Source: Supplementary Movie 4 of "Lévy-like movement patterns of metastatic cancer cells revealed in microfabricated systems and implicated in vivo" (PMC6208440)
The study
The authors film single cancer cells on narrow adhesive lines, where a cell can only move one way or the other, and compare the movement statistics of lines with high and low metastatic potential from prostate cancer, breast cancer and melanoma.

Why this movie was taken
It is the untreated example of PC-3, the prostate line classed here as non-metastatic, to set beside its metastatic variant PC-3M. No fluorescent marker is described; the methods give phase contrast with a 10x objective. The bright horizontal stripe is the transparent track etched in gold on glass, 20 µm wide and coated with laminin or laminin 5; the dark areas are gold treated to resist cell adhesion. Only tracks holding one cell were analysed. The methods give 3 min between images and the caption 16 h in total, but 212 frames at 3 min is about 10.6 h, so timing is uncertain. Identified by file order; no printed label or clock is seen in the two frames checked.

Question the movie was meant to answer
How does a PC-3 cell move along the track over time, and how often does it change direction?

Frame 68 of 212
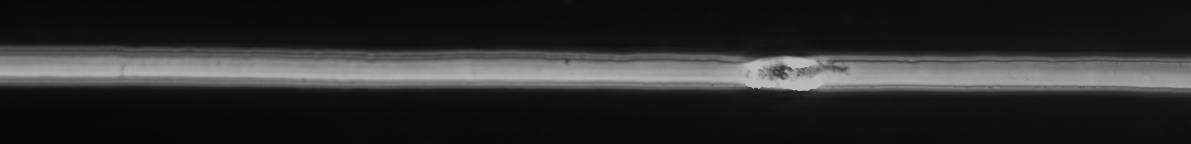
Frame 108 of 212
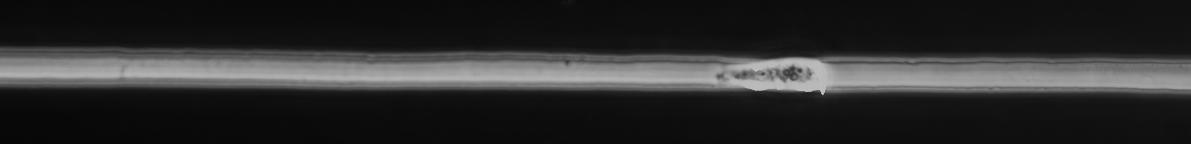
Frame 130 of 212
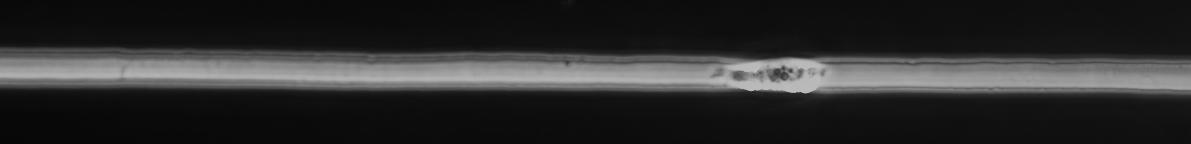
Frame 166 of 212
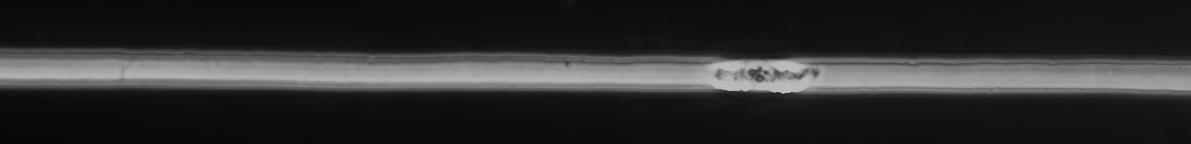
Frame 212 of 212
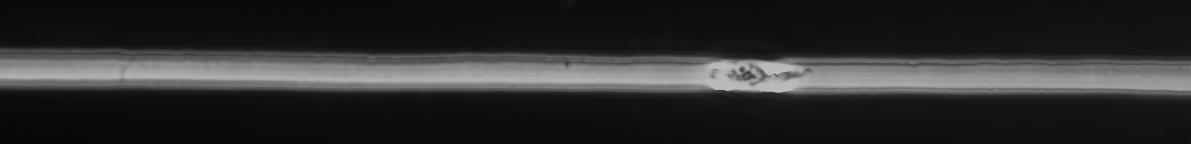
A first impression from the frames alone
Polarity reversals keep a nearly constant rhythm even when the cell's reach changes. Seen: in the notes' tracking, the body reaches its back-step limit at frames 51, 78, 101, 125, 151, 174 and 196, so the gaps are 27, 23, 24, 26, 23 and 22 frames. This rhythm follows an irregular first 37 or so frames of failed steps and double collapses. The last two gaps are only slightly shorter although back-step processes reach much less far after about frame 157. Known: cells on confined adhesive patterns can oscillate between opposing lamellipodia. Inference: random switching should give broadly scattered run times. A front that fails on reaching a fixed length should cycle clearly faster when its reach falls. A near-constant period therefore leans toward an internal timer, such as Rac-Rho feedback or adhesion turnover, over a pure length limit. Only six gaps from one cell support this.

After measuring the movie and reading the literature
One "random" cancer cell reverses with regular rhythm
One prostate cancer cell on a narrow line (1 of 1 filmed), shown as an example of random wandering, swings back and forth about every 24 frames for six cycles, but the film cannot say whether an internal clock or the length of its arms sets the beat.

What could not be tested comes first. No other movie holds an untreated PC-3 cell, no molecular marker was imaged, and the one available test of mechanism, period against reach, was inconclusive. Everything below concerns one cell and six cycles.

The cell is offered as an example of diffusive motion, yet it swings with a regular beat. After correcting a slow stage drift, I followed its ring-like bodies in every frame. The rightmost points fall at frames 51, 80, 101, 125, 151, 174 and 196; all six gaps lie between 21 and 29 frames, and the autocorrelation repeats near 25, 50 and 73 frames. The enlarged frames and kymograph show a long process leaving one end, collapsing, and the other end taking over. Simulated memoryless switching matched the autocorrelation in 0.1-0.2% of runs, without correction for the cell having been picked as rhythmic. Against a strict rhythm, the early leftward turns are irregular (gaps 17 and 34), half cycles vary by 20%, and some extensions are doubled or short.

The claim that the beat ignores reach, and so points to a timer, is not established. Much of the apparent late loss of reach is the whole cell drifting left. Measured from the body, reach falls about 20% and period about 10%, from only two late gaps. The fitted slope of 0.53 lies midway between timer and length limit; timing jitter alone spans 0.10 to 0.97, just short of both extremes. The right tip also slows, which weakens the argument that shorter reach must mean a faster cycle. Tips stopping repeatedly at similar places leave a footprint or track effect open, though late right-hand stops move inward.

None of five other movies shows the same rhythm; three of these rest on kymographs. The source paper pools PC-3 cells as diffusive, and no rhythm appeared in the passages searched. Supplementary Fig. 1 nevertheless plots about ten PC-3 traces, of which roughly four visibly swing by eye, so the raw behaviour is in print without comment. Caption lengths of Movies 3 and 4 are probably interchanged, making the period about 72 rather than 109 min; that is inference, and the plotted traces exceeding 900 min speak against it.

Regular oscillation on lines is known, nearest in MDCK cells on 20 um tracks, with antiphase lamellipodia in melanoma and oscillating states in MDA-MB-231. What is left as new is one PC-3 example. Whether it is typical needs single-cell autocorrelation over many PC-3 tracks.

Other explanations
1. Memoryless reversals: for, PC-3 population MSD exponent 1.04; against, 0.1-0.2% of simulated runs. About 0.03.
2. Length-limited front: for, period and reach fall together (Spearman 0.75, p=0.08) and right reach is 90-103 px in five successive extensions (46, 77, 105, 125, 150); against, period falls half as much as reach. About 0.35.
3. Internal timer (first reader): for, period fell only 10%; against, period did fall with reach and the jitter interval narrowly excludes slope 0. About 0.2; mixture 0.2.
4. Spatial memory or track feature: for, right tips stop at 882-896 px in five extensions and left tips at 662-687 px in all but one of nine; MDCK cells bounce between footprint edges. Against, later right stops at 848 and 827; body swing only about 25 px; in MDCK period and amplitude grow with time, here they do not. Conditioning of the track was not tested. About 0.15.
5. Imaging or stage artefact: against, horizontal drift about 0.5 px or less. About 0.01.

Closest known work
Nearest, PMC8257581 (opened): single MDCK cells on 20 um fibronectin lines oscillate strikingly regularly, explained by footprints. Same: regular reversal on a line of the same width. Differs: epithelial cells, period and amplitude grow with time and amplitude can exceed cell size.
PMC5436877 (opened): melanoma cells with two lamellipodia oscillating out of phase, Rac/Rho/ECM model. Same: antiphase ends in a cancer cell. Differs: cell type, post arrays.
PMC11062138 (opened): review; MDA-MB-231 spread- and moving-oscillating states with 10-60 min periods, earlier periodic movers (zyxin-depleted HT-1080, dendritic cells), and the debate on random versus deterministic reversals. Differs: not PC-3; protrusion oscillation there is independent of direction reversal.
PMC10014943 (abstract only): Rac-Rho-paxillin oscillation model.
Left as new: only a measured regular rhythm in one PC-3 cell that the source labels diffusive. The search was limited (8 keyword searches, several off-target).

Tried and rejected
First tracker run drifted onto the bright halo because of a wrong vertical clamp and was discarded. Memoryless and weakly regular switching were simulated and fit poorly. The period-versus-reach test is inconclusive. A fixed track landmark near 890 px was considered; later stops at 848 and 827 argue against it as sole cause. A match of this cell to a Supp. Fig. 1 trace was tried by eye and not found. Late MCF-7 and PC-3M tracks failed and were not used.

